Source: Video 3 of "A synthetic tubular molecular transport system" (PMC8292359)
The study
The authors build hollow filaments and small rod-like "pistons" from multi-layer DNA origami, enclose pistons inside the capped filaments, and use single-molecule fluorescence microscopy to examine how the pistons behave. There are no cells; everything is purified DNA on glass.

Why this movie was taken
It is an example of filaments that can hold more than one piston; the number per track is set by the mixing ratio of piston-loaded to empty barrel subunits. Red is Cyanine-5 on the barrel subunits that form the filaments; green is Cyanine-3 on the pistons (8 dyes each). Filaments are fixed to the glass through biotin-neutravidin. Invader DNA strands were added beforehand to free pistons from their docking sites. No electric field is mentioned for this movie. It is a single TIRF view with the two channels merged, played in real time; the methods give 10 frames per second per channel. Each original camera pixel is 104 nm (the file appears enlarged). No clock or scale bar is visible.

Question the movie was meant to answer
How do pistons on the same filament behave over time, relative to the filament and to each other?

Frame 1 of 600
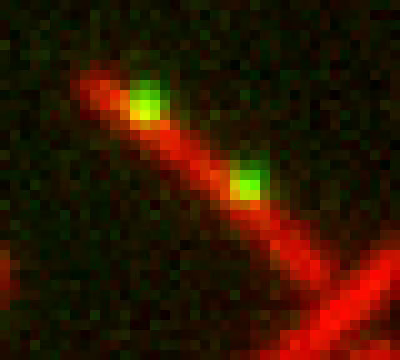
The system is a one-dimensional track: DNA-origami barrel subunits joined end to end form a hollow filament, and rod-like DNA pistons sit inside its bore. Each piston is initially held at a docking site by DNA hybridisation; invader strands displace that attachment, after which thermal collisions alone should drive it back and forth, since no motor or stated field supplies a direction. The wall should restrict this motion to the filament axis, and the caps should prevent escape. Two pistons in one bore presumably cannot pass, so the test is whether each moves freely, sticks, or is limited by its neighbour.

Here the Cyanine-5 barrels outline a straight filament about 3.3 µm long, ending near a second filament that shows no piston signal. Two compact Cyanine-3 spots mark pistons about 1.3 µm apart, one roughly 0.7 µm from the far end, the other past the middle. Both are displaced to the same side of the barrel signal, which probably reflects channel misregistration rather than pistons lying outside the tube. Each spot is diffraction-limited, so it could hide more than one piston. Invader has been added, but a single frame cannot show whether either piston is released or still docked.

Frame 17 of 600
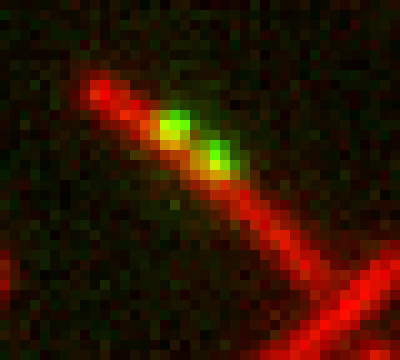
The pistons are released, and there are more of them than the two spots suggested. By 0.3 s the signal nearer the middle has moved about 0.6 µm toward the far end, and at 0.4 s it parts into two dim spots of similar brightness, about 1.3 and 2.0 µm from the far tip. Each dim spot holds roughly a quarter of the Cyanine-3 light, while the spot near the far end holds about half. If pistons are similarly labelled, the simplest reading is four pistons, starting as two unresolved pairs.

The outer pair stays about 0.6 µm from the tip for the first second, then opens: around 1.3 s one member remains there and the other lies near 0.95 µm. By now the two groups are about 0.5 µm apart, each again with half the light.

The reversals and unequal steps along a stationary filament fit thermal diffusion confined to the bore rather than directed transport. The closing gap need not mean attraction, since random motion would produce it too.

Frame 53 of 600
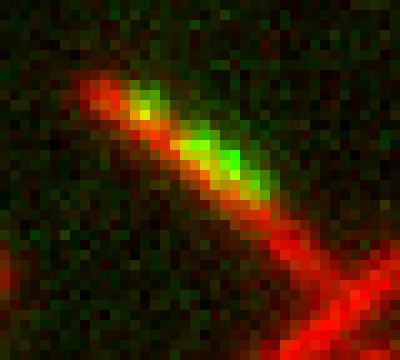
The outermost piston hops between two preferred places in the bore, while the others diffuse and regroup behind it. It lies near 1.0 µm from the far tip at first, is near 0.65 µm by 0.5 s, back near 1.0 µm from about 1.1 to 2.1 s, and then near 0.65 µm again. Each hop takes only one or two frames, whereas the stays last up to about 1 s, so the piston seems to be held briefly by shallow traps or local obstacles rather than sliding over an even surface. What forms them is not visible.

The inner pistons meet near 1.5 µm and part again, one of them reaching about 2.0 µm with a quarter of the Cyanine-3 light. For most of the last 0.7 s a lone quarter-bright spot marks the outermost piston, and the remaining three quarters spread over about 1 µm. The shares keep the count at four. Their repeated approach and separation argues against lasting adhesion and one-way transport.

No piston centre goes beyond about 2.0 µm from the far tip, leaving the 1 µm or more beside the neighbouring filament unvisited. A few seconds may not suffice to reach it, though an obstruction in the bore is possible.

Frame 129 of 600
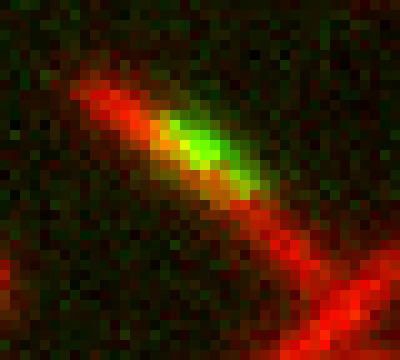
The four pistons crowd, spread and crowd again in the fixed filament, as single-file diffusion with collisions would produce. The outermost piston stays near 0.65 µm from the far tip for the first second, then leaves it within one frame. Two pairs, each with about half the Cyanine-3 light, stand near 1.0 and 2.0 µm at about 1.2 to 1.5 s. From about 2.0 to 2.6 s all four are packed toward the inner limit of their range.

After more than 2 s of spreading they contract into a patch about 0.7 µm wide, centred 1.35 µm from the tip. They stay there for about 1.8 s, a long hold for pistons that can move half a micrometre in 0.1 to 0.3 s. In the middle of it one piston, a quarter of the light, steps out to about 2.0 µm for 0.3 s and returns, so the cluster is not bound together. A shared trap or mutual blocking could hold it; attraction is not shown. The signal now spreads over about 1.2 µm again.

No piston passes about 2.0 µm from the tip in any frame, although several reach that limit. An obstruction or defect in the bore there is now more plausible than too little time.

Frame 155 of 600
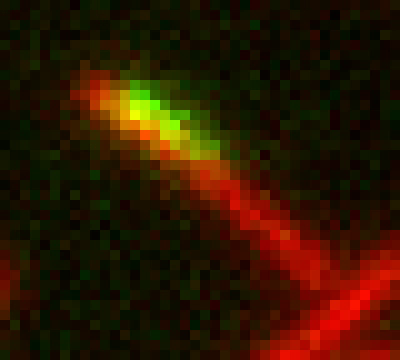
The pistons move toward the far end one after another rather than as a block, as a single file must when its outermost member goes first. About 0.7 s into the interval the outermost piston jumps roughly 0.3 µm in one frame to its earlier stopping place, some 0.6 µm from the far tip, leaving a dim spot ahead of the bright group. The others follow over the next 1.1 s, the brightest point sliding from about 1.35 to 0.65 µm. The crowd then backs off to about 1.0 µm for 0.3 s and returns.

By 2.4 s the innermost piston, about a quarter of the Cyanine-3 light, has separated near 1.45 µm while the other three remain outward, and the signal now stretches over about 1.2 µm. That unequal motion argues against a rigid link, although transient contact remains possible. The shared shift needs no driving force: once the outermost piston vacates space, diffusion can fill it, and the shift is soon partly reversed.

Because the pistons moved away from the unvisited stretch beside the neighbouring filament, this interval mostly does not test the suspected obstruction there.

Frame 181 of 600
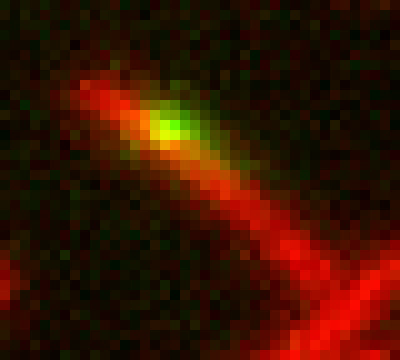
The innermost piston breaks away from the crowd near the far end, diffuses down the bore and rejoins it, so the pistons are not permanently linked. It makes a brief trial excursion at 0.1 to 0.2 s, returns, then leaves again. A dim, compact spot holding a quarter of the Cyanine-3 light stays about 1.9 to 2.0 µm from the far tip for roughly 0.9 s and merges with the others within about 0.2 s. Shorter excursions follow just before the end.

The three pistons left behind carry the other three quarters. While the lone piston is away their bright group shifts from about 0.65 to 0.95 µm from the tip, and afterwards returns to 0.65 µm, the same two places where the outermost piston paused earlier. They therefore move without being tied to the distant fourth. The pistons now form one group near 1.0 µm with a fainter inward tail.

The lone piston's pause lies at the edge of the unvisited stretch, which fits an obstruction there, but transient sticking to the bore could produce it too.

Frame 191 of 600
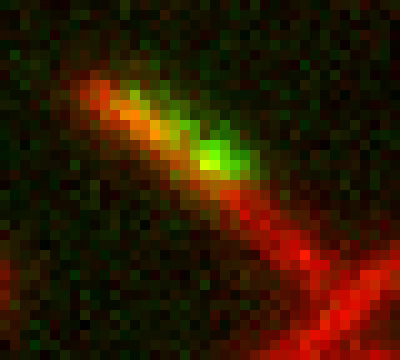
The pistons regroup from three-and-one to two-and-two, which needs only one middle piston to change neighbours. At first three of them make a bright group about 1.05 µm from the far tip, while the innermost, near a quarter of the Cyanine-3 light, lies about 0.9 µm away toward the neighbouring filament. Within 0.3 s the four close into one patch. They then part into two pairs near 1.0 and 1.45 µm, merge again, and now show a compact bright spot near 1.5 µm with a faint outward tail.

The faint tail and the bright spot carry about equal light, so the tail is a pair spread along the bore and the bright spot a pair close together. Two pistons of unequal brightness are therefore not needed, nor is any passing, which the narrow bore should forbid. The pairing is short-lived, against lasting adhesion.

The innermost piston touches its usual limit at about 2.0 µm and goes no farther.

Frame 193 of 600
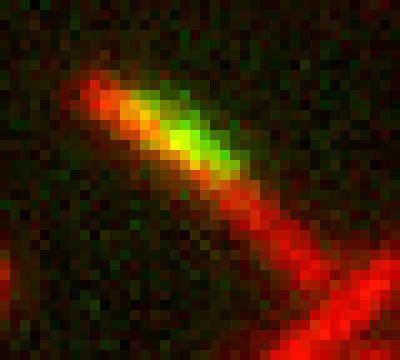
The pistons close up again inside the fixed filament, and the two pairs merge into one continuous file. For the first 0.1 s the inner pair stays as a compact bright spot near 1.5 µm from the far tip with half of the Cyanine-3 light. The outer pair, blurred a moment ago, is now resolved as two dimmer spots near 0.63 and 1.0 µm. Over the next 0.1 s the gap fills: the brightest point lies about 0.4 µm farther toward the far end, in one patch roughly 1.2 µm long.

Signal persists near the bright spot's old position, so the inner pair did not move as a unit. More likely one of its members stepped outward and the second piston moved toward it, while the outermost and innermost stayed on either side. A shift this size in 0.1 s is compatible with the rapid, reversing diffusion seen earlier and needs neither a driving force nor attraction.

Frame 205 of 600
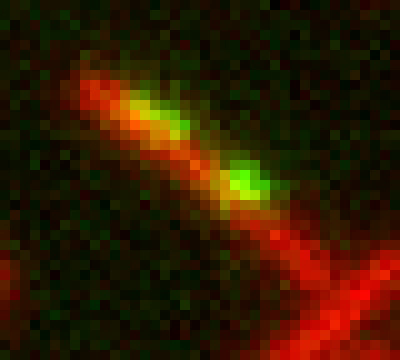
A middle piston shuttles between its two neighbours, so the four pistons switch between two-and-two and three-and-one. Within 0.1 to 0.2 s the crowded patch opens into three Cyanine-3 maxima spread over about 1 µm. The pistons then form an outer and an inner group roughly 0.8 to 1.3 µm apart for most of 0.6 s, usually with close to equal light. Next the inner group fades to a quarter of the light while the outer one grows to three quarters and stretches. Only 0.2 s later both groups hold half again, as expected if the third piston went outward and came back. Bleaching cannot explain light that returns in the same proportion.

A piston lies about 1.8 to 2.0 µm from the far tip in nearly every frame for a second, again at the edge of the unvisited stretch. Repeated stops there favour a barrier in the bore, but sticking to the wall remains possible.

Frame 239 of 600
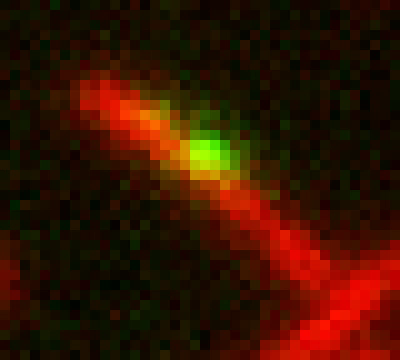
The four pistons pass through two clear groupings, two-and-two and then one-and-three, with a crowded state between, as reversible single-file diffusion would produce. For about 1.2 s the outer pair wanders between about 0.6 and 1.0 µm from the far tip while the inner pair ranges up to about 2.0 µm. Both then become compact: two equally bright spots stand 1.0 µm apart, near 1.0 and 2.0 µm, for about 0.4 s. All four next contract to a patch about 0.8 µm wide near 1.4 µm.

The outermost piston then jumps out within one frame and stays mostly near 0.65 µm for 0.9 s with a quarter of the Cyanine-3 light, while the other three move behind it. It is now returning as a faint spot about 0.65 µm from the bright group. Its sudden hops between the same places at about 0.65 and 1.0 µm fit shallow traps or local barriers in the bore.

The inner pair leaves the edge of the unvisited stretch again, so any sticking there is reversible. A barrier that blocks entry but permits retreat still fits, since no piston crosses that edge.

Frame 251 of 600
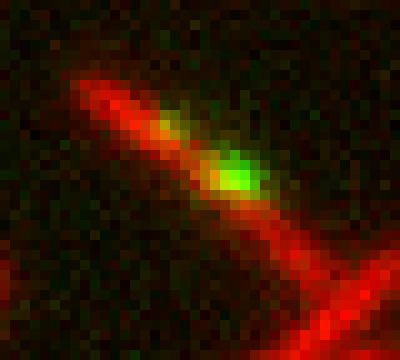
The pistons rearrange from one outer and three inner, to three outer and one inner, and back within 1.2 s, so both middle pistons change sides while the end pistons keep theirs. At first a faint outermost piston lies beyond the bright group. The pistons close into one patch near 1.4 µm from the far tip, and at 0.4 s the arrangement is reversed: three quarters of the Cyanine-3 light is in the outer group, and the innermost piston stands about 0.85 µm inward with the remaining quarter. They merge again for about 0.6 s. In the last 0.1 s they open to the starting pattern, with a lone quarter-bright piston near 0.95 µm and three close together near 1.8 µm.

Bleaching cannot give reversible swaps, and single-file motion yields them without any passing. The last change moves two pistons several tenths of a micrometre in about one frame, which shows how fast free stretches of motion can be.

The innermost piston again comes up to, but not beyond, the edge of the unvisited stretch, still consistent with a barrier there.

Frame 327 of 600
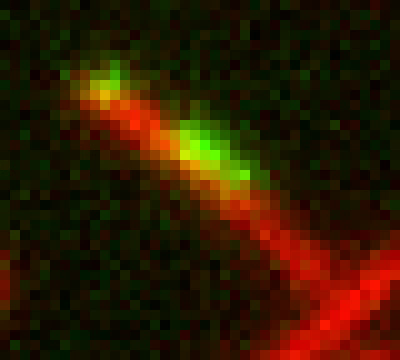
The outermost piston travels to the far end and is held there, while the other three keep diffusing behind it. For the first 1.8 s all four lie between about 0.95 and 2.0 µm from the tip. The outermost then advances in stages, pausing near 0.6 and 0.3 µm, and within about a second it is 0.2 µm from the visible end of the barrels. It remains there in every frame for the last 4.8 s, with a frame-to-frame spread of only about 0.02 µm, so it makes no excursions between samples. Transient binding at the cap or nearby wall is the simplest cause, and the stop at the tip fits confinement by the cap.

The tip spot holds a steady 27% of the Cyanine-3 light, as expected for one piston of four. The rest rearranges among three pistons: one near 1.3 µm and two near 1.9 µm, then all three at 1.9 µm for 0.3 s, later two near 1.3 and one near 1.9 µm. Their motion continues unchanged, so holding one piston does not stop the others.

The last 1 µm or more beside the neighbouring filament remains unvisited, even when three pistons are packed at its edge, strengthening the case for a barrier.

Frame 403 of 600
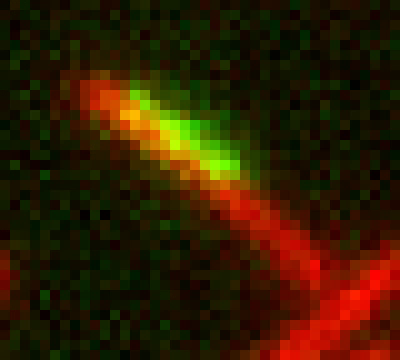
The piston held at the far end comes loose and rejoins the others, so its stop there was reversible. It stays for another 0.7 s, then moves inward over about 0.3 s, pauses for 0.3 s near 0.6 µm from the tip with its quarter of the Cyanine-3 light, and merges with the rest at 1.3 s. Its path back to the group is visible, so its spot was not lost to bleaching.

The pistons cluster near 1.35 µm, spread, and cluster there again around 3.5 to 4.5 s. Between these the outermost stands alone near 1.0 µm while three sit near 1.8 µm. At about 4.8 s it moves out again and rests near 0.6 µm for 0.6 s. A second piston then joins it on the outer side within one frame, giving two and two.

From then on four separate maxima appear in several frames, for example near 0.6, 0.95, 1.45 and 2.0 µm. With the quarter-sized shares seen throughout, this makes four pistons the firm count. They pause at the same few places repeatedly, which fits an uneven bore rather than smooth free diffusion.

No piston enters the stretch beside the neighbouring filament, although several reach its edge, as a barrier would predict.

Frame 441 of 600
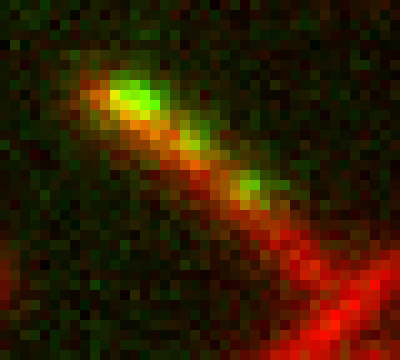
An outer pair becomes held while the inner two pistons meet and separate, so mobility differs along the same bore at the same time. The four gather in a mid-track patch and have opened by 0.9 s into a bright spot and two dimmer ones, near 0.65, 1.35 and 1.95 µm from the far tip. Their Cyanine-3 shares are about half, a quarter and a quarter, so the bright spot is two pistons that cannot be resolved from each other.

This pair stays within about 0.1 µm of the same place for 2.9 s. It is some 0.4 µm short of the position where a single piston was held at the tip earlier, so this stop is inside the bore rather than at the cap. Its members could be stuck to each other, to the wall, or confined in one short stretch; the movie does not distinguish these.

Meanwhile the inner two merge into one spot near 1.35 µm, stay close for most of 1.4 s, and part again, now near 1.25 and 2.0 µm. Their contact is reversible, and the outer pair does not follow them.

The innermost piston stops about 1.2 µm from the neighbouring filament, again at the suspected barrier.

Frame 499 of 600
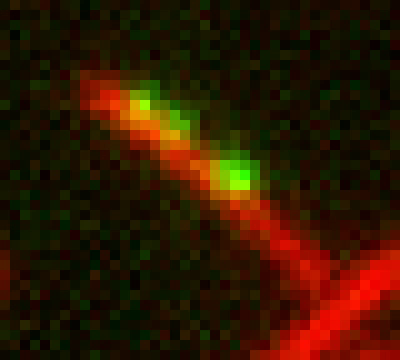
The four pistons lock into two separate pairs for 2 s before becoming mobile again. Within 0.2 s the inner two join into a compact spot at the edge of the unvisited stretch, about 2.0 µm from the far tip, while the outer pair stays near 0.55 µm. Each spot holds about half of the Cyanine-3 light, and the 1.4 µm between them stays nearly empty. The inner pair does not shift measurably; the outer pair loosens inward once for 0.3 s and returns. Free pistons would separate within a few tenths of a second, so something holds each pair: a trap in the bore, a short confining stretch, or temporary sticking together.

The inner pair lets go first, at about 2.1 s, spreading toward the far end while the outer pair remains for another 0.8 s. The pairs are thus not coupled across the gap. All four then mix, with four maxima around 3.8 to 4.0 s, and the outermost briefly leaves its outer stop. Now the outer two are resolved near 0.65 and 1.05 µm, and the inner two form a compact spot near 1.8 µm.

The inner pistons again stay more than about 1 µm from the neighbouring filament, still consistent with a barrier.

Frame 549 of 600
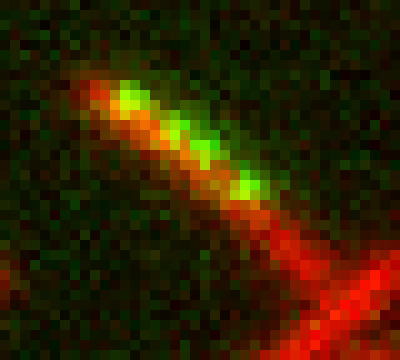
The four pistons cycle through every single-file grouping and are now all resolved at once, spread along the stretch they can reach. Four Cyanine-3 maxima span about 1.5 µm, near 0.5, 1.05, 1.35 and 1.95 µm from the far tip.

The pistons reached this by regrouping over 5 s. From about 0.6 to 1.5 s three of them crowd near 0.65 µm with three quarters of the light, leaving the innermost alone near 1.9 µm; this state holds for about 1 s, although a piston can cross the gap in a few frames. One then moves back to give two and two, about 0.7 µm apart. Short-lived spreads follow, with pistons touching the inner limit twice, and all four pack into one patch near 1.05 µm around 3.0 s. Two-and-two returns for most of the next 1.9 s, with the pairs' spacing changing. The crowding remains reversible, without lasting adhesion or net drift, but several groupings persist longer than a chance encounter of freely diffusing pistons would suggest.

The innermost piston again stops over 1 µm from the neighbouring filament, consistent with the suspected barrier.

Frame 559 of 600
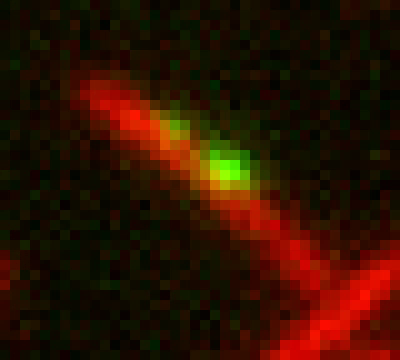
The pistons go from three outer and one inner to one outer and three inner within 1 s, so both middle pistons change sides. From 0.1 to 0.4 s the outer three gather into a bright group near 1.0 µm from the far tip, leaving the innermost about 1 µm inward with a quarter of the Cyanine-3 light. At 0.5 s all four maxima reappear over about 1.4 µm. The outermost then leaves its outer stop and the file contracts inward into a continuous patch.

Three pistons now form a compact bright spot near 1.7 µm, with the outermost as a faint one about 0.65 µm outward. Frame contrast varies, so only shares within a frame are compared. The reversal fits single-file diffusion without passing.

The innermost signal retreats about 0.3 µm from its usual stop, so any sticking there is again reversible and the suspected barrier is not tested further.

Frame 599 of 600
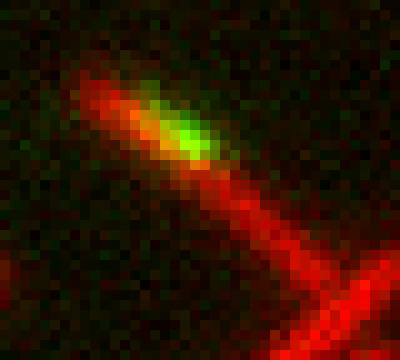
The pistons end the movie still mobile: over the last 4 s they crowd, spread and move overall toward the far end. At first three sit inward near 1.7 µm from the far tip with the outermost alone about 0.7 µm away. By about 0.8 s all four have packed into a patch about 0.7 µm wide near 1.4 µm, where they stay for roughly a second. After another spread the innermost stands near 1.95 µm around 3.0 to 3.3 s, about 0.7 to 0.8 µm from the other three and with a quarter of the Cyanine-3 light. By 3.6 s it has rejoined while the outermost hops out toward 0.6 µm, so the signal now extends outward from a peak near 1.2 µm.

Across the minute the light divides into quarters whenever the groups are clearly separated, so four pistons, none lost, is the simplest count. They move unequally and reversibly, in order along one bore as far as can be told, and pause at a few repeated places, without permanent adhesion. None entered the last 1 µm or more, most simply because of a defect in the bore, a separate barrel segment abutting there, or an unlabelled piston stuck inside.

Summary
Barrel subunits of DNA origami join into a hollow filament fixed to glass. Its bore confines rod-like pistons, and invader strands free them from their docking sites. Thermal collisions then suffice to move them, with the wall permitting motion only along the axis. At 0 s two compact Cyanine-3 spots sat 1.3 µm apart on a filament about 3.3 µm long. Each was two pistons: at 0.4 s the inner spot split in two, and whenever groups were clearly separated through the minute they held about a quarter, half or three quarters of the light. Four similarly labelled pistons, none lost, is the simplest count, and four maxima were resolved at times from 26 s on. They regrouped repeatedly as two-and-two, three-and-one or one-and-three, crowding mid-track (10–12 s) and toward the far end (15–18 s), without net drift. One piston was held 0.2 µm from the far tip from about 28 to 33.4 s, then rejoined the others. From 44 to 46 s two pairs stood still 1.4 µm apart before mixing again. No piston centre went beyond about 2.1 µm from the far tip.

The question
Relative to the filament, the answer is clear: pistons move back and forth along a stationary track, with hops of several tenths of a micrometre in 0.1 s alternating with stays of 0.3 to several seconds at a few repeated places (frames 1–62, 136, 218–239, 269–340, 412–470). The motion is therefore diffusive but not even. Relative to each other, they move unequally, meet and part: one can be held while its neighbours keep moving (frames 280–334), and pairs or triples form and dissolve (frames 165–173, 291–293, 443–471, 505–515). They are neither rigidly linked nor permanently stuck together. The regrouping needs only single-file order, with middle pistons changing neighbours. The identically labelled pistons lose their identities whenever spots merge, so the movie cannot prove that they never pass or distinguish contact from mere proximity. The count assumes similar labelling. One filament also cannot show how typical this is.

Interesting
1. No piston entered the last 1 µm or more beside the neighbouring filament, although up to three at once were packed at its edge (frames 291–293, 443–462). A blocked bore, an unlabelled stuck piston, or a separate barrel segment abutting there could explain this. I am sure of the exclusion, less of its cause. Super-resolution tracking followed by electron microscopy of the same filament would test it.

2. Pistons stopped repeatedly near 0.2, 0.6, 0.95, 1.35 and 1.95 µm from the far tip, the outermost switching between neighbouring stops within a frame or two. Traps or obstacles in the bore, such as base stacking, residual docking strands or imperfect barrel joints, are possible; confidence in the stops is good, in the cause low. In another DNA-origami machine, a rotor in a tight bearing, dwells at stacking-based docking sites had mean durations of about 0.6 to 1.7 s (PMC4788491). Comparing dwell times with changed salt, passivated piston ends or more invader would test it.

3. Pairs stayed unresolved for 2 s or longer, in one case almost 6 s (frames 412–470, 443–462), longer than free pistons should remain together. Piston-to-piston stacking or a shared trap would both explain this; confidence is low. Pistons in two dye colours with stacking or passivated ends, compared with hard-rod single-file simulations, would separate these and also test passing.

